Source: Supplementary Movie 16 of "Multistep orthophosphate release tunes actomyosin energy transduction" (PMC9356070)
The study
The authors ask how release of phosphate from myosin II relates to the power-stroke, the swing of the myosin lever arm. They combine modelling, single-molecule fluorescence and high-speed atomic force microscopy (hs-AFM) of purified rabbit skeletal muscle proteins: actin filaments and heavy meromyosin (HMM, a two-headed myosin fragment).

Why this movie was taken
It is one of the added raw hs-AFM movies. The text cites it for the comparison of HMM bound to one actin filament with HMM held between two filaments; it appears to show the one-filament case. The nucleotide condition is not stated in the material available (probably ADP, or ADP with metavanadate, an analogue of phosphate). Proteins lie on a lipid bilayer on mica, in buffer. There is no fluorescent marker: the colour scale shows surface height, presumably brighter for taller. Three recordings run side by side, each with its own clock and scale bar (length not stated here; 30 nm in a related figure). Frames are 0.15 s apart, from 0.15 to 12.60 s; the left and middle panels turn black when their recordings end.

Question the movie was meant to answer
How are HMM heads and lever arms arranged on an actin filament, and does this change or stay the same between frames?

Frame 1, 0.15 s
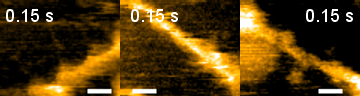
Each of the three recordings follows one main actin filament lying on a lipid bilayer, with heavy meromyosin (HMM) available to bind it. HMM carries two heads, each with a motor domain that grips actin and hydrolyses ATP, and a lever arm that joins it to the shared coiled-coil tail. In muscle, a head carrying ADP and phosphate binds actin, releases phosphate and swings its lever arm. The order of those last two steps is what the study asks. With no labels, surface height is the only readout, so the experiment tests whether the heads and lever arms on one filament hold a fixed arrangement or switch between frames.

At the start, the filaments are intact and appear to carry bound protein. In the middle recording the filament is narrow along its upper stretch, then becomes wider and taller further down, as expected if HMM heads sit on it there. The right-hand filament bears a knob on its upper flank just where it leaves a broad, unidentified patch, a good candidate for a bound HMM head. Its far stretch is taller and wider than bare actin should be, so more protein may coat it there, and a small mass lies on the bilayer beside it. The left filament is too diffuse to separate heads from actin. The bilayer in the close-up holds no clear tall particles, so little free HMM rests there. Individual lever arms, and hence their pre- or post-stroke orientation, cannot yet be resolved.

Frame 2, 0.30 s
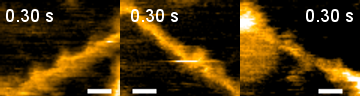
The filaments keep their bound material over this 0.15 s, with no clear attachment, detachment or lever-arm swing. In the middle recording a wide bulge still projects from the filament's upper flank, with a lower shoulder farther along, as expected if HMM heads remain strongly bound. The whole filament has moved sideways, so the bulge's new place is better explained by filament or stage movement than by myosin stepping. Filament and bilayer both look lower, pointing to altered height tracking rather than lost protein, and the single tall line is a scan-line glitch.

The left filament is now clearer, with low bumps along its upper flank. These could be HMM heads or actin's own helical repeat, known to be about 36 nm, and this frame cannot separate them. On the right, the far stretch stays tall and wide and shows a low shoulder on its upper flank. The knob beside the patch reads lower and more ragged in this scan, and the small mass on the bilayer is fainter and more spread out, so it is probably loosely held and mobile. Lever-arm orientation remains unresolved.

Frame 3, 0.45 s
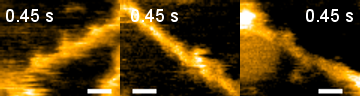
The HMM on the middle filament most likely stays attached through this interval. Its bulge keeps its place along the actin, and this time the filament itself barely moves. The bulge now resolves into a tall spot on the filament with a short projection from the upper flank, which would fit a motor domain and a lever arm, or two neighbouring heads. Because the outline was blurred before, the sharper shape probably reflects better tracking and cannot be read as a power-stroke.

On the right, the knob beside the broad patch is distinct again at the same site, so its faintness at 0.30 s was not detachment. The far shoulder also persists, and the small mass beside the filament is compact again close to its former position. It is therefore probably tethered or lying on the bilayer, and less mobile than I suggested.

The left filament shifts with its bumps, and the low material along its lower flank thins. Filament movement explains this at least as well as HMM detachment. A tall structure at that recording's edge, possibly a second filament, complicates the single-filament reading there.

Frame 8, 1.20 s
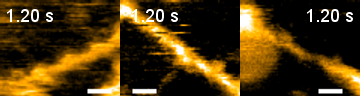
HMM on the middle filament appears to change its arrangement, the first such change in this movie. The upper-flank projection persists to 0.75 s, is gone by 0.90 s and stays absent, whereas a smaller bump further along the same flank remains. From 0.75 s a faint, thin strand is visible on the opposite flank and is still there at 1.20 s. It is low and slender enough to be HMM's coiled-coil tail on the bilayer, and it meets the actin almost directly across from the lost projection. One HMM with its tail lying across from its heads would look like this: a head may have let go or folded onto the actin while the molecule stayed. An unrelated strand settling there is still possible. No lever-arm swing is resolved.

On the right, the small mass moves about 15 nm farther from the filament by 0.75 s, if the scale bar is 30 nm, while patch and actin hardly move. It then lies at the edge of the field and is only partly seen, so firm tethering to this actin looks unlikely. The knob beside the patch and the far shoulder are both still present at 1.20 s. The left filament's bumps survive as the filament moves but blur by 1.20 s, too ambiguous to call detachment.

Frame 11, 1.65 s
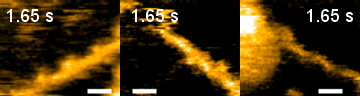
The middle filament probably lost its firm hold on the bilayer along its upper stretch. That stretch is disturbed at 1.50 s and remains broken up at 1.65 s, while its far end stays at the field's edge. Wandering actin or poor tip tracking fits better than severing, since no clean gap with two ends appears. Further down, the upper-flank bump keeps its place, consistent with strongly bound HMM. The thin strand opposite becomes very faint but can still be traced at its old place, so it is not shown to have left.

On the left, two bumps persist as the outline sharpens, so the blur at 1.20 s was not detachment. They stand about 39 nm apart if the bar is 30 nm, within the spread of 36.8 ± 4.3 nm reported for actin's half-helical repeat by hs-AFM [PMC4337605]. That suits either actin's helix or heads bound at equivalent sites. A faint strand lies outward from one bump at 1.50 s, much as at 0.75 s, which hints at a tail there but remains weak.

The right filament's far stretch loses height at 1.35 s and stays low, and its shoulder goes with it. The broad patch does not read lower and the knob beside it stays, so poor height tracking is a weak explanation. Protein probably left this stretch, perhaps several HMM heads, although a neighbouring structure moving off it cannot be excluded. No lever-arm swing is resolved.

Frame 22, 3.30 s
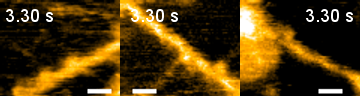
The middle actin filament stays intact, and HMM most likely stays bound to it at two places. The upper stretch that broke up at 1.65 s is continuous again at 3.30 s, which supports wandering actin or poor tracking over severing. The lower bump on its upper flank keeps its place throughout. A second projection appears higher on that flank from 2.55 to 2.85 s and is no longer distinct by 3.00 s. It stands about 35 nm from the bump if the bar is 30 nm, at the site where the first projection was lost by 0.90 s.

The faint strand on the opposite flank keeps reappearing at one place, and its line runs across the actin to this second projection. A coiled-coil tail on the bilayer, with heads on the other side of the actin, is now plausible. If so, the HMM probably never left, and its heads project only part of the time, either because they are mobile or because they lie on top of the actin. Brief binding of another HMM at this site would look similar.

On the left, both bumps persist. One looks taller and broader at 2.70 s only, too brief to be a lasting lever-arm change. On the right, the knob beside the broad patch keeps its place while the far stretch remains low.

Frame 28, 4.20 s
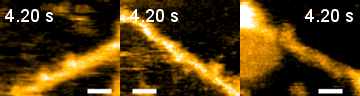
HMM appears to stay bound near its existing sites for this 0.9 s, while the actin carrying it moves. In the middle recording, the filament's upper stretch kinks at 3.60 s, straightens by 3.90 s and bends again by 4.20 s. This fits loosely held actin, perhaps pushed by the tip, better than myosin force, because the bumped stretch below barely shifts.

The upper-flank bump there now has better support as HMM. In several frames from 3.30 to 4.05 s a thin, low strand seems to run outward from it across the bilayer, as a coiled-coil tail would. It is not clear at 4.20 s. The strand on the opposite flank is lost among streaks, which could be mobile protein or tracking noise, so its identity as a tail remains open.

The left filament's two bumps persist, blurring only briefly, and the right filament's projection beside the broad patch also stays. No power-stroke-like change in lever-arm orientation is resolved.

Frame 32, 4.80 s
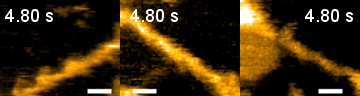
HMM on the middle filament loses its earlier arrangement here. The upper-flank bump that I had treated as stably bound is absent from its place by 4.35 s and does not return there by 4.80 s. A mass remains about 25 nm farther along the same flank, if the bar is 30 nm, at the edge of the field. Low material already stood at that spot at 4.05 and 4.20 s, while the bump was still in place. The bump's HMM has therefore more likely let go, leaving a neighbour that was there before, than moved along with its actin. The strand that ran outward from the bump is gone too, as expected if the whole molecule left. The faint opposite-flank strand, where it can be picked out again at 4.65 and 4.80 s, lies if anything slightly farther back, which also speaks against the actin having carried the bump forward. A lever-arm swing is a weaker explanation, since no stationary motor domain with a reoriented arm can be seen.

The left filament keeps both bumps: they broaden at 4.50 s, sharpen at 4.65 s and dim at 4.80 s, within the variation already seen. A faint strand lies outward of one of them at 4.65 s, as at 3.90 and 4.05 s, which gives an HMM tail there some support. On the right, the projection beside the broad patch also persists, though ragged at 4.80 s. None of the left or right changes is a sustained rearrangement.

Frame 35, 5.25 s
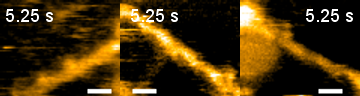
HMM now appears settled in its new arrangement on the middle filament. The stretch that lost its bump by 4.35 s stays without a lasting one through 5.25 s, so that loss was more than flicker between scans. The mass farther along the same flank persists and stands partly apart from the actin at 4.95 and 5.25 s, as a bound head or head pair would. It is more likely a neighbouring HMM than the one that stood on the vacated stretch.

This mass creeps back along the actin by about 6 nm from 4.65 to 5.25 s, if the bar is 30 nm. A faint strand, visible again on the opposite flank at 5.10 and 5.25 s, shifts the same way by a similar amount. A shared shift means scan drift or sliding of the actin with what is bound to it, not myosin stepping, and it is also what a tail attached to this filament would do.

The actin upstream turns wavy at 4.95 s, straightens at 5.10 s and bends again at 5.25 s. Such reversals suggest loosely held actin, not directed myosin force. The left filament's bumps persist, one looking taller at 4.95 and 5.10 s before both blur. The right filament's projection beside the broad patch varies in outline but remains. No lever-arm swing is resolved.

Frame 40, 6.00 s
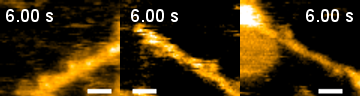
HMM on the middle filament probably stays bound while its actin is displaced. The upper-flank mass near the field's edge keeps creeping back along the filament through 5.70 s, by about 7 nm since 5.25 s if the bar is 30 nm, and the opposite strand moves with it until it fades after 5.55 s. The mass then lies distinctly farther back at 5.85 s, broad and ragged, and is more compact at 6.00 s, about 16 nm behind its 5.70 s position. The upstream actin bends sharply in the same step, and its far stretch is missing at 6.00 s. One attached HMM carried by shifting actin, helped by scan drift, explains these moves. They run opposite to the apparent jump at 4.35 s, so they do not favour relocation with the actin for that earlier change. Exchange between two HMMs remains possible. Myosin walking is unlikely, because skeletal HMM is not processive, and no lever-arm swing is resolved. The missing stretch may be lifted off the bilayer or badly tracked, as at 1.65 s, though breakage cannot yet be excluded.

The strand's shared movement with the mass supports a tail held to this filament, but its join to a head is not seen. The left filament's bumps sharpen, then blur again at 6.00 s, and the right filament's projection beside the broad patch persists, most compact at 6.00 s.

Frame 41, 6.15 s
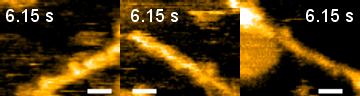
The middle actin filament recovers a straight, continuous course while HMM probably stays bound. The upstream stretch that was ragged and cut short at 6.00 s now extends farther, nearly to the field's edge, so lifted or poorly tracked actin explains its absence better than the breakage I had left open. The upper-flank mass stays near its 6.00 s position but looks lower and less compact. A partly mobile head would fit, but the bilayer background also reads higher, so this is not evidence of detachment or a lever-arm swing.

On the left, one of the two bumps now stands out as a small knob from the upper flank, at the site and spacing it has kept since 1.35 s. The sharper outline suits an HMM head better than actin's helix alone, if it lasts. The low patch on the bilayer beside that filament has come and gone near the same place since about 1.05 s, so it is probably loosely held material there. A patch in the middle recording is new and may be mobile protein or streaks. The right filament's projection beside the broad patch persists, less distinct than before.

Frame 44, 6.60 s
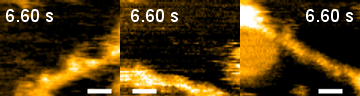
The middle actin filament loses its hold on the bilayer again, and its HMM can no longer be followed. By 6.45 s the upstream stretch is reduced to scattered fragments, while the downstream stretch still carries the upper-flank projection, so HMM probably stayed bound until then. One frame later that position is empty. Actin lies far to one side at a shallower angle, with a broad, tall portion, and a separate ragged mass stands at the opposite edge. A shifted scan area alone would not change the angle, so the filament may have swung round, or another one may have come into view. Severing, which I had thought unlikely at 6.15 s, is possible again. Myosin force or a power-stroke is a poor explanation for so large a jump.

The left filament's knob broadens but stays raised, so an HMM head remains plausible. The low patch beside that filament disperses, suggesting mobile material or streaks. The right filament's projection persists.

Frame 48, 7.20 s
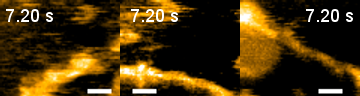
The left actin filament probably breaks, or loses a short stretch from the bilayer, just beyond its knob. Actin ran on to the structure along the field's edge at 6.60 s, but from 6.75 s the tall part stops at the knob and a gap separates it from that structure, which stays in place. Between 6.60 and 7.05 s both bumps also slide along the filament's axis toward the gap, by roughly 10 nm if the bar is 30 nm, and keep about their spacing. Actin released from a tether at that end could slide in this way. A gap lasting four frames together with this sliding favours severing, perhaps by the tip, over a tracking lapse, although low material at 7.20 s partly bridges the gap. The knob stays on the actin end and moves with it, as a strongly bound HMM head would.

The middle actin settles at its new shallow angle, so a candidate HMM can be followed again. A projection stands on its upper flank from 6.75 s, blurs at 7.05 s and is compact at 7.20 s, with a lower extension opposite at 6.90 and 7.20 s. These could be heads, or a head and tail; continuity with the earlier HMM is unproven.

The right projection persists but shrinks as actin and patch also read lower, so detachment is not implied. No lever-arm swing is resolved.

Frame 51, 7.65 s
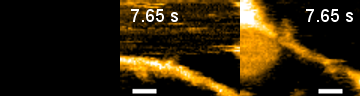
The left actin filament stays cut short, and its free end swings, until its recording ends after 7.50 s. The gap beyond its tall part is still there at 7.35 and 7.50 s, and the shortened filament now lies about 9° shallower than at 7.20 s, as an end no longer anchored would. This strengthens severing. The knob's HMM assignment weakens, though: the end splits into two prongs at 7.35 s, as an HMM partly separated from actin might look, then becomes one low, blunt mass. The tallest point is now the other bump, which keeps its place along the actin, so whatever forms that bump stays bound. The knob's HMM may have moved or let go, and the recording stops before this can be tested.

On the middle filament, actin shifts sideways and bends more at 7.65 s. The upper-flank projection flattens at 7.35 s, returns at 7.50 s and is absent at 7.65 s, when a small bump stands farther along. The opposite extension remains, so a neighbouring HMM is as plausible as a tail of the same molecule. One frame cannot show a lasting rearrangement.

The right projection is distinct again, supporting continued attachment. No lever-arm swing is resolved.

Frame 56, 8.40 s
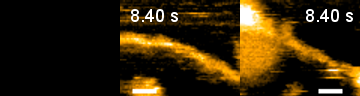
HMM on the middle filament probably let go or became too mobile to image. The opposite-flank extension persists at 7.80 s, but by 7.95 s that flank is smooth, and no compact extension returns through 8.40 s. The upper-flank bump of 7.65 s also fails to last, so it gives no support for a rearranged head. Because actin stays continuous as both disappear, loss of bound protein fits better than loss of the filament. Heads that rotated onto the actin's top or underside would look similar, however, and the broad, blurred actin at 8.25 s could hide a small one.

Between 8.25 and 8.40 s the whole filament shifts sideways with its curve largely kept, and a separate mass enters at the field's edge. Drift of the scanned area could explain both, so this mass cannot be called the released HMM.

The right filament's projection is obscured at 7.95 s but distinct again from 8.10 s, consistent with lasting attachment. No lever-arm swing is resolved.

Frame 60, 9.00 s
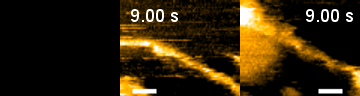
HMM may not have left the middle filament as completely as I suggested. Low, diffuse material fringes the actin's opposite flank from 8.40 to 8.85 s, with one short prong at 8.55 s that does not last. Mobile heads or tails that remain close to the actin could average into such a fringe, though a tip-shape artefact is also possible. By 9.00 s most of it is gone and the actin is narrow, with tall spots along its length. Loss of mobile protein or better tracking would explain this, and the spots may be actin's own subunit pattern. No bound head is clear.

The filament's bend, the mass beneath it and the mass entering at the opposite edge all shift the same way by 9.00 s. This supports scan drift for much of the movement, although the sharper bend suggests the actin also flexes.

The right filament's projection varies in outline but persists, consistent with lasting attachment. No lever-arm swing is resolved.

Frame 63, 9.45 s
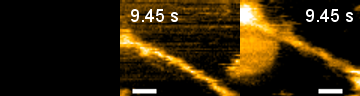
A compact candidate HMM is again visible on the middle filament. From 9.15 s a projection stands on the opposite flank, just beyond the bend, where actin was already tall at 9.00 s. It stays as the bend straightens by 9.30 s, so it is not just a kink in the actin, and at 9.45 s it is taller and more compact, as one or two strongly bound heads would be. My 8.40 s reading of release is weaker now: the same HMM may have stayed near the actin as mobile heads and become visible again, although a new molecule binding is equally possible. Faint material beside it at 9.15 s is too brief to call a tail.

The projection shifts backward across the bilayer, but masses at both edges move in a similar direction, so scan drift explains this better than myosin stepping.

The right filament's projection stays ragged but present, supporting lasting attachment. No lever-arm swing is resolved.

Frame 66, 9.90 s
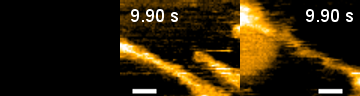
HMM probably stays on the middle filament until at least 9.75 s, and its shape becomes clearer. The compact projection of 9.45 s lengthens by 9.60 s, and at 9.75 s it is a prong that joins actin at one end and leans away from it toward the filament's far end. A bound head with its lever arm angled outward would look like this, as would two neighbouring heads. Low, diffuse material beyond the tip at 9.60 and 9.75 s could be a mobile coiled-coil tail. Without the filament's polarity or a resolved motor domain, the lean cannot be assigned as pre- or post-stroke, and the sharpening is not a swing.

At 9.90 s the prong is gone from view, but this is no evidence of detachment. The blunt mass at the field's edge jumps inward and proves to be probably the end of a second actin filament, and the first filament matches its earlier course well if the whole field has moved by about 39 nm, taking the bar as 30 nm. The prong stood closer to the opposite edge than that, so the shift would carry it out of view with its actin.

The right filament's projection persists to 9.75 s, then becomes ragged as nearby actin reads lower.

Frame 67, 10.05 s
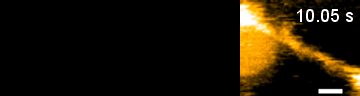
HMM on the right-hand filament probably stays bound through this step, and its actin stays intact. At 9.90 s the actin beyond the broad patch was thin and ragged and the projection was hard to pick out. At 10.05 s the actin is continuous and wider, and a low, fuzzy projection stands again on its upper flank, close to where it leaves the patch. Patch and actin both read higher than before, so recovered height tracking explains the return better than a new HMM binding. The fuzzy outline would suit a head held at this site but still mobile, though it is too coarse to separate motor domain from lever arm.

The middle recording has ended just after its field shifted, so how long its HMM stayed bound cannot be tested; its black panel is not loss of protein. Only the right filament can now test whether an arrangement lasts, and it shows no lever-arm swing.

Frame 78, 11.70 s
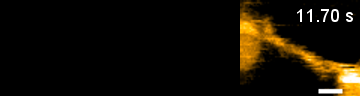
HMM on the right-hand filament probably stays bound at the same actin site throughout this interval, the longest-lasting arrangement in the movie. Between 10.65 and 10.95 s, the broad patch, the filament and the projection all shift the same way by a similar amount, while a tall mass enters at the opposite edge. That is scan drift, not myosin stepping, and the projection keeps its place relative to patch and actin.

Its outline keeps changing. It is merged with fuzz at 10.35 and 10.65 s, a blunt knob at 10.95 s, a prong leaning away from the patch at 11.10 s, a broad shoulder at 11.40 s and a short, more upright knob at 11.70 s. A head held on actin with a flexible outer part, perhaps lever arm or second head, would look like this, though a short strand from the patch crossing the filament could too. Because the lean does not last and no motor domain is resolved, this is not a power-stroke. The entering mass is unidentified.

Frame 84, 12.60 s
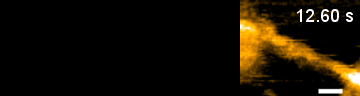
HMM on the right-hand filament probably keeps its actin site to the end of the recording. The projection beside the broad patch is ragged and leaning at 11.85 s, a short, more upright knob from 12.15 to 12.45 s, and a blurred shoulder at 12.60 s. These are shapes it has shown before, so they fit a held head with a mobile outer part and give no sign of a lasting lever-arm change.

The actin itself changes more. Its far stretch, ragged through 12.00 s, becomes continuous by 12.15 s. From 12.30 s its middle looks broader, with a low fringe along the lower flank that lasts to 12.60 s. Loosely attached HMM heads or tails could average into such a fringe. However, patch and actin also read higher by 12.45 s, and a tip-shape or tracking change could widen the filament, so new binding is not established.

The tall mass at the far end remains unidentified. This filament therefore supports lasting attachment, but cannot say whether the lever arms are pre- or post-stroke.

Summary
HMM grips actin through motor domains, from which lever arms lead to a coiled-coil tail. In muscle, binding with ADP and phosphate leads to phosphate release and the lever-arm swing, whose order the study asks about. Here, only surface height reports these parts, so every HMM assignment is tentative.

In the middle recording, a probable HMM formed a bump on the actin's upper flank until 4.20 s. A second projection about 35 nm away was seen to 0.75 s and again from 2.55 to 2.85 s. A thin strand on the opposite flank, recurring from 0.75 to 5.55 s, met the actin across from that projection, as a tail would. The bump was lost by 4.35 s, probably by release, and a neighbouring mass remained, shifting with the actin until 6.45 s. After the filament jumped at 6.60 s, candidate heads came and went: lost by 7.95 s, visible again at 9.15 to 9.75 s, then probably carried out of view at 9.90 s.

The left filament kept two bumps about 39 nm apart from 1.35 to 6.60 s. It then probably broke at 6.75 s just beyond one of them, slid toward the gap and swung. On the right, the far stretch lost tall material at 1.35 s, but a projection beside the broad patch kept its site throughout, from 0.15 to 12.60 s. Actin repeatedly bent and shifted, largely through loose surface attachment and scan drift. Distances assume a 30 nm bar.

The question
The movie answers this partly. Candidate HMMs project from the flank of single actin filaments and often keep their sites over many frames: on the middle filament until 4.20 s, and on the right for the whole 12.6 s, apart from brief scans where the projection is indistinct. Their outlines change between frames, as at 10.95 to 11.70 s, which fits a held head with a mobile outer part. The prong at 9.75 s is the clearest candidate for a head with an angled lever arm, but two heads would look similar. No frame separates motor domain from lever arm or shows filament polarity, so pre- and post-stroke states cannot be assigned, and no power-stroke is seen. The unstated nucleotide limits interpretation further.

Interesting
First, the right projection keeps its actin site while its outline alternates between prong, shoulder and upright knob (10.35 to 12.60 s). One head may hold actin while its lever arm or partner head moves. Confidence is low to moderate, because a strand from the patch could look alike. Imaging single-headed S1 beside HMM, on polarity-marked actin with known nucleotide, would test this.

Second, on the middle filament a projection comes and goes at one actin site (seen to 0.75 s, then from 2.55 to 2.85 s), while a thin strand keeps recurring directly across the actin. One HMM may stay attached with its tail on the bilayer while its heads project only part of the time. Confidence is low to moderate, since the join between strand and heads is hidden by the actin. Tail-less S1, or HMM with a bulky tag on its tail, would test it.

Third, the left actin develops a lasting gap just beyond its knob at 6.75 s, then slides by roughly 10 nm and swings. Bound HMM might locally strain actin, or the tip may simply cut it. Severing is moderately likely, a role for HMM very uncertain. Break positions could be compared with and without HMM at several tip forces.

